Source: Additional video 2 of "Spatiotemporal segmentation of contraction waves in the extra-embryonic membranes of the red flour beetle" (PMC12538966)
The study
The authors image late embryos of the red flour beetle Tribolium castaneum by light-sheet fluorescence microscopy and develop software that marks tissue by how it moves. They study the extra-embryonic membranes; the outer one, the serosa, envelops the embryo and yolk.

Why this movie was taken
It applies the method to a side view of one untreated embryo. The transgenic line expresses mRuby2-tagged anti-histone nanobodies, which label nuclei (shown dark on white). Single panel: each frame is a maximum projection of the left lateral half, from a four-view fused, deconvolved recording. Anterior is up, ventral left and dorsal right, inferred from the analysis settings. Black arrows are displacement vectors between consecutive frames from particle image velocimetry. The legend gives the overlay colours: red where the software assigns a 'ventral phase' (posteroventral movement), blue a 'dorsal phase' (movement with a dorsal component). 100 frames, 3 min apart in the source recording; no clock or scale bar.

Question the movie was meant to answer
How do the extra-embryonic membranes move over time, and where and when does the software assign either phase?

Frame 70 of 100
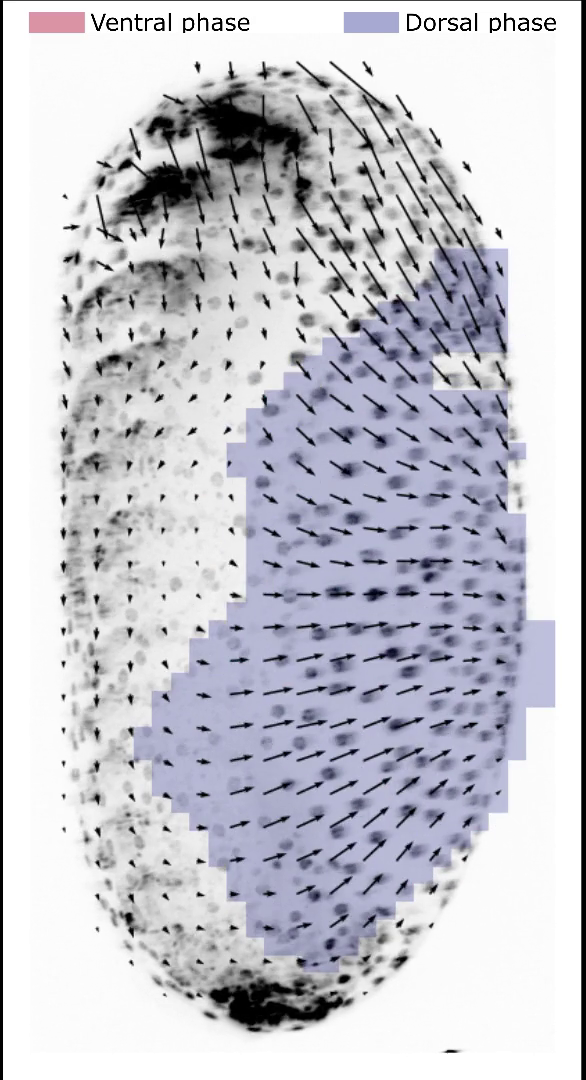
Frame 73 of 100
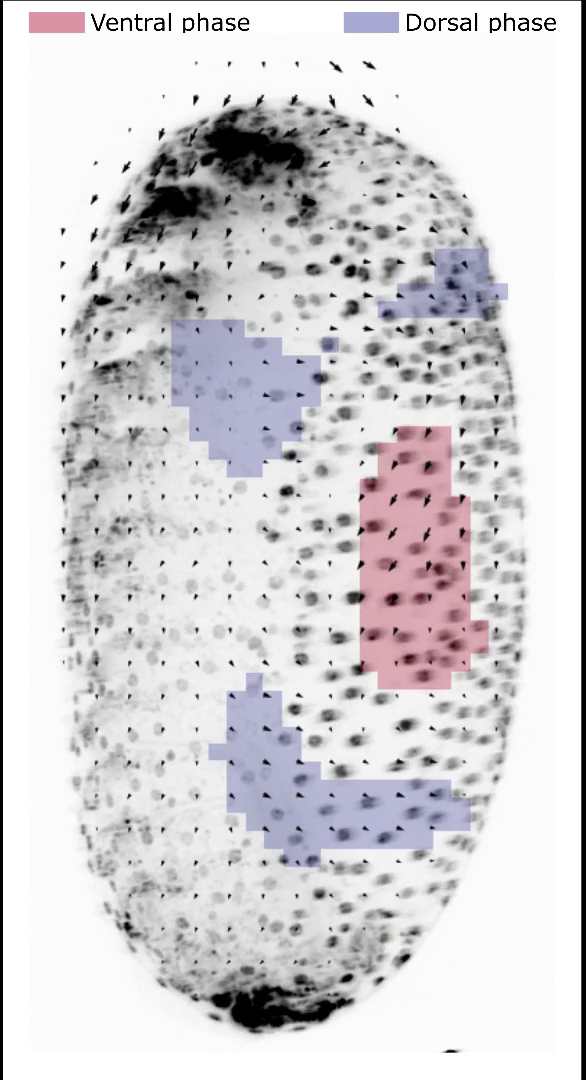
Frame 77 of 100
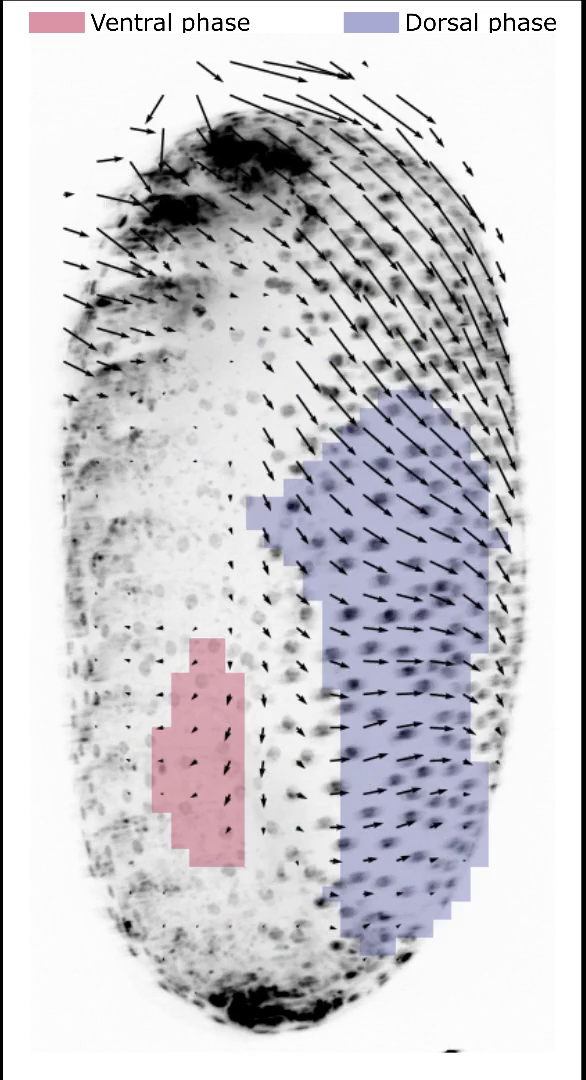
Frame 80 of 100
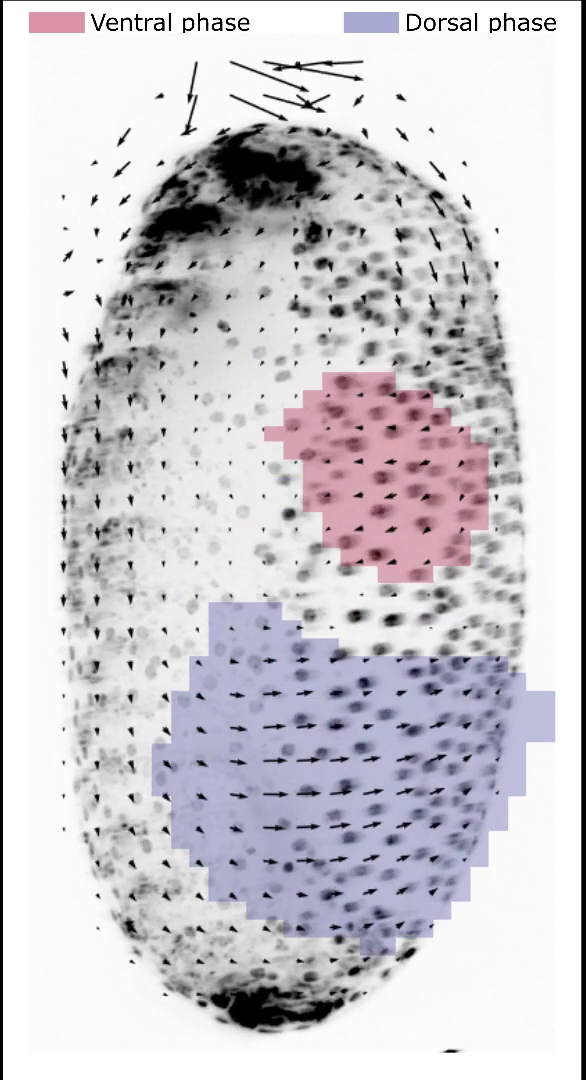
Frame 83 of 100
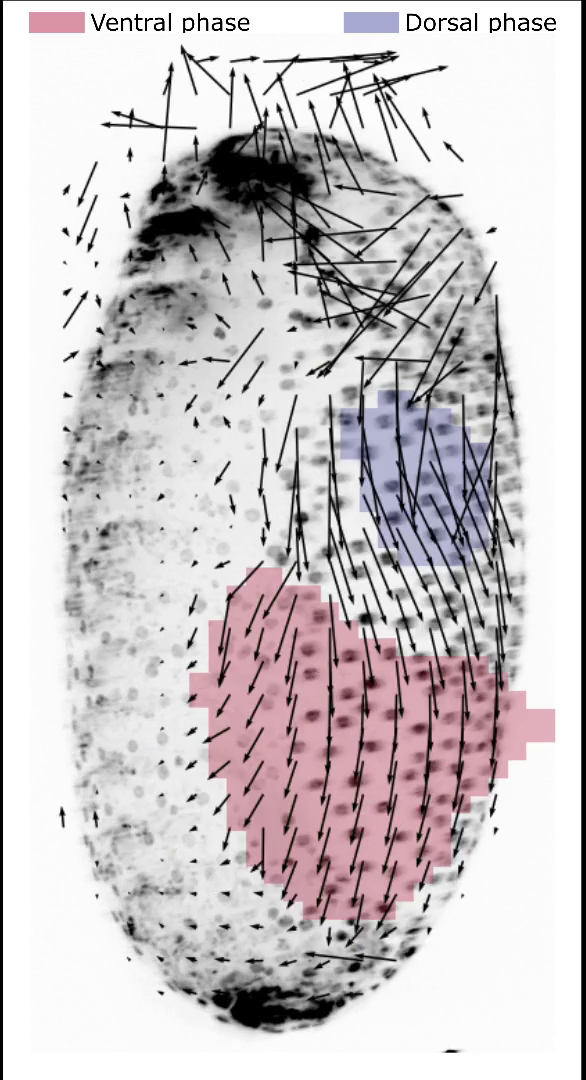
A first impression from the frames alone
The front shortens in held steps while the rear recoils, like a ratchet. After the fourth and fifth pulses, head and cover move posteriorly together and do not spring back, while posterior nuclei recoil anterodorsally each time. Two ends of one continuous sheet thus behave differently: elastic return behind, retained shortening in front. The head step follows the pulse by roughly 6-9 min the first time and about 3 min the second, so coupling may tighten as slack is lost. The steps are seen; a tension ratchet is inferred, and the embryo's own contraction could instead hold the shortening.

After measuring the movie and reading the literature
Beetle embryo's head retreats, then returns at rupture
In one beetle embryo, the head end drew back about 38 µm over the 42 minutes before its enclosing membranes burst, in two jumps with slow creep between them, while tissue at the rear swung back and forth, and it returned to the front of the egg within about 12 minutes of the burst.

Tests I could not run come first: no second embryo, no tension measurement, no serosa-less embryo and no faster imaging. What follows is motion in one embryo; its cause is inferred.

Late Tribolium embryos lie inside a closed serosa that pulses before it ruptures. The reader saw the head end shorten in held steps while rear nuclei sprang back. In the arrow-free movie of the same embryo, the anterior outline moved about 5 px in 69 frames, then 18 px over frames 69-71 and 6 px at 76-77, ending 36 px (38 µm) back at frame 83. Both steps (2 of 2) were held, but only 2 of 5 pre-rupture pulses produced one, and a third of the shortening is creep. The head interior moved with its cover and the posterior pole hardly moved.

The rear patch recoiled in 2 of 2 pulses. Front tissue kept more displacement than rear tissue in 12 of 12 pulse-view pairs, though the views overlap. The contrast is clear in pulse 5 (100% against 11-18% kept) and weaker in pulse 4 (100% against 32-66%). Lags of 9 and 3 min are two values at 3-min sampling and cannot show tightening.

The most telling event lies outside the reader's window. As the membranes open, the outline returns by 24, 10, 2 and 1 px to its pre-step row. That favours membrane tension over the embryo's own contraction, as does literature: muscle twitches come about 7.6 h after rupture, and the serosa contracts autonomously and squeezes the abdomen during withdrawal. But the return probably ends at the eggshell, the head interior overshoots, and retracting membranes could push the head forward. Rebound alone is not proof.

A true ratchet is not established. Anterior nuclei drift backwards before the first reported wave and slip partly after pulses 2 and 3, and the head interior slips about 1 px after pulses 3 and 4. The first step coincides with the rear's anterodorsal return, so that 'recoil' could be active pulling. Detachment from the eggshell could explain the large, late first step. My earlier claim that the front narrows is withdrawn.

The paper plots head-region speed peaks and calls those before rupture sporadic. Figs 1-4 and Additional file 3 do not show head displacement. The nearest paper opened, PMC4786423, describes abdominal squeezing after rupture; head displacement before rupture and its return remain new in what I found.

Next: head-to-eggshell distance in the paper's other recorded embryos, then serosa-less embryos and laser opening around each step.

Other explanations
1. The embryo's own contraction holds the shortening (0.1). For: head interior moves with its cover. Against: return begins at rupture; twitching is reported only after rupture. Slow non-muscle shortening is not excluded.

2. Steadily rising anterior serosal contraction plus independent pulses, no ratchet (0.5 as the mechanical detail; compatible with tension). For: early drift, creep, slip-back. Against: steps of 13 and 6 px against 0.2-2 px per frame.

3. Sudden detachment of the front from the eggshell (0.4 as a contributor to step 1). For: almost no outline motion through pulses 1-3, then 13 px in one frame, 9 min after the rear jump. Against: a second step follows when the front is already free. Adhesion was not imaged. It could explain the longer first lag without tightening.

4. Rebound caused by retracting membranes pushing the trunk or its fluid forward, not by release (0.25 as the main cause of the rebound). For: overshoot of the head interior; abdominal squeezing is known. Against: outline recovery starts in the rupture frame, before the sheet has withdrawn far. Not separable at 3 min.

5. Fluid or volume loss (0.05). For: front gives up space. Against: rear width unchanged (row 500, 225-228 px). Not measured directly.

6. Drift, registration or arrow artefact (0.02). Against: bead-registered recording, posterior pole nearly fixed, present without arrows. The four views come from one fused volume and are not independent.

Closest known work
NEAREST: PMC4786423 (eLife 2016, opened; two long passages plus keyword search). Same: Tribolium serosa contracts autonomously and visibly squeezes the embryo away from the eggshell, with serosa-less comparison. Differs: that squeeze is of the abdomen during withdrawal, after rupture. Left as new: displacement of the head before rupture, in two steps plus creep, and its return at rupture.

PMC12538966 (source, opened). Same embryo and waves; Fig. 1C plots head-region speed. It does not integrate displacement or compare front with rear retention.

PMC4117572 (PLoS One 2014, opened by keyword). Serosal rupture 52.1 h, muscle twitches 59.7 h; an abrupt anteriorward extension of the head is noted at serosal window closure, a much earlier stage.

PMC3828757 (Biol Open 2013) and PMC11274815 (Cells 2024), both opened by keyword. Serosal withdrawal and tissue identity; no pre-rupture head displacement in the passages found.

PMC4445457, PMC7403717, PMC4656187 (not opened, search abstracts only). Ratcheted or pulsatile contraction in Drosophila at cell scale; not a whole embryo within its membranes.

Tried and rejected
- Main-movie row threshold: failed, arrows and legend counted.
- First clean-movie outline: floored at row 32; redone in checks.
- Dense optical flow: no output; replaced by template tracking, two window sizes.
- Posterior silhouette: saturated at the window edge; pole position rests on a check and the dark-clump centroid.
- Front narrowing from fixed-row widths: withdrawn, confounded by the moving taper.
- Earlier statement that the rear keeps only 0-10%: corrected. It is 11-18% in pulse 5 and 32-66% in pulse 4 (row 480).
- Frames 10-24 as a quiet control: not flat, 7-10 px anterior drift; counted against a ratchet.
- Anterior tracks fall to correlation 0.3-0.5 at frame 84; anterior nuclear values after frame 83 are not used.
- Leg track after rupture runs to -26 px and may have lost its target; not used.
- All tool calls were spent, so no further test could be added.

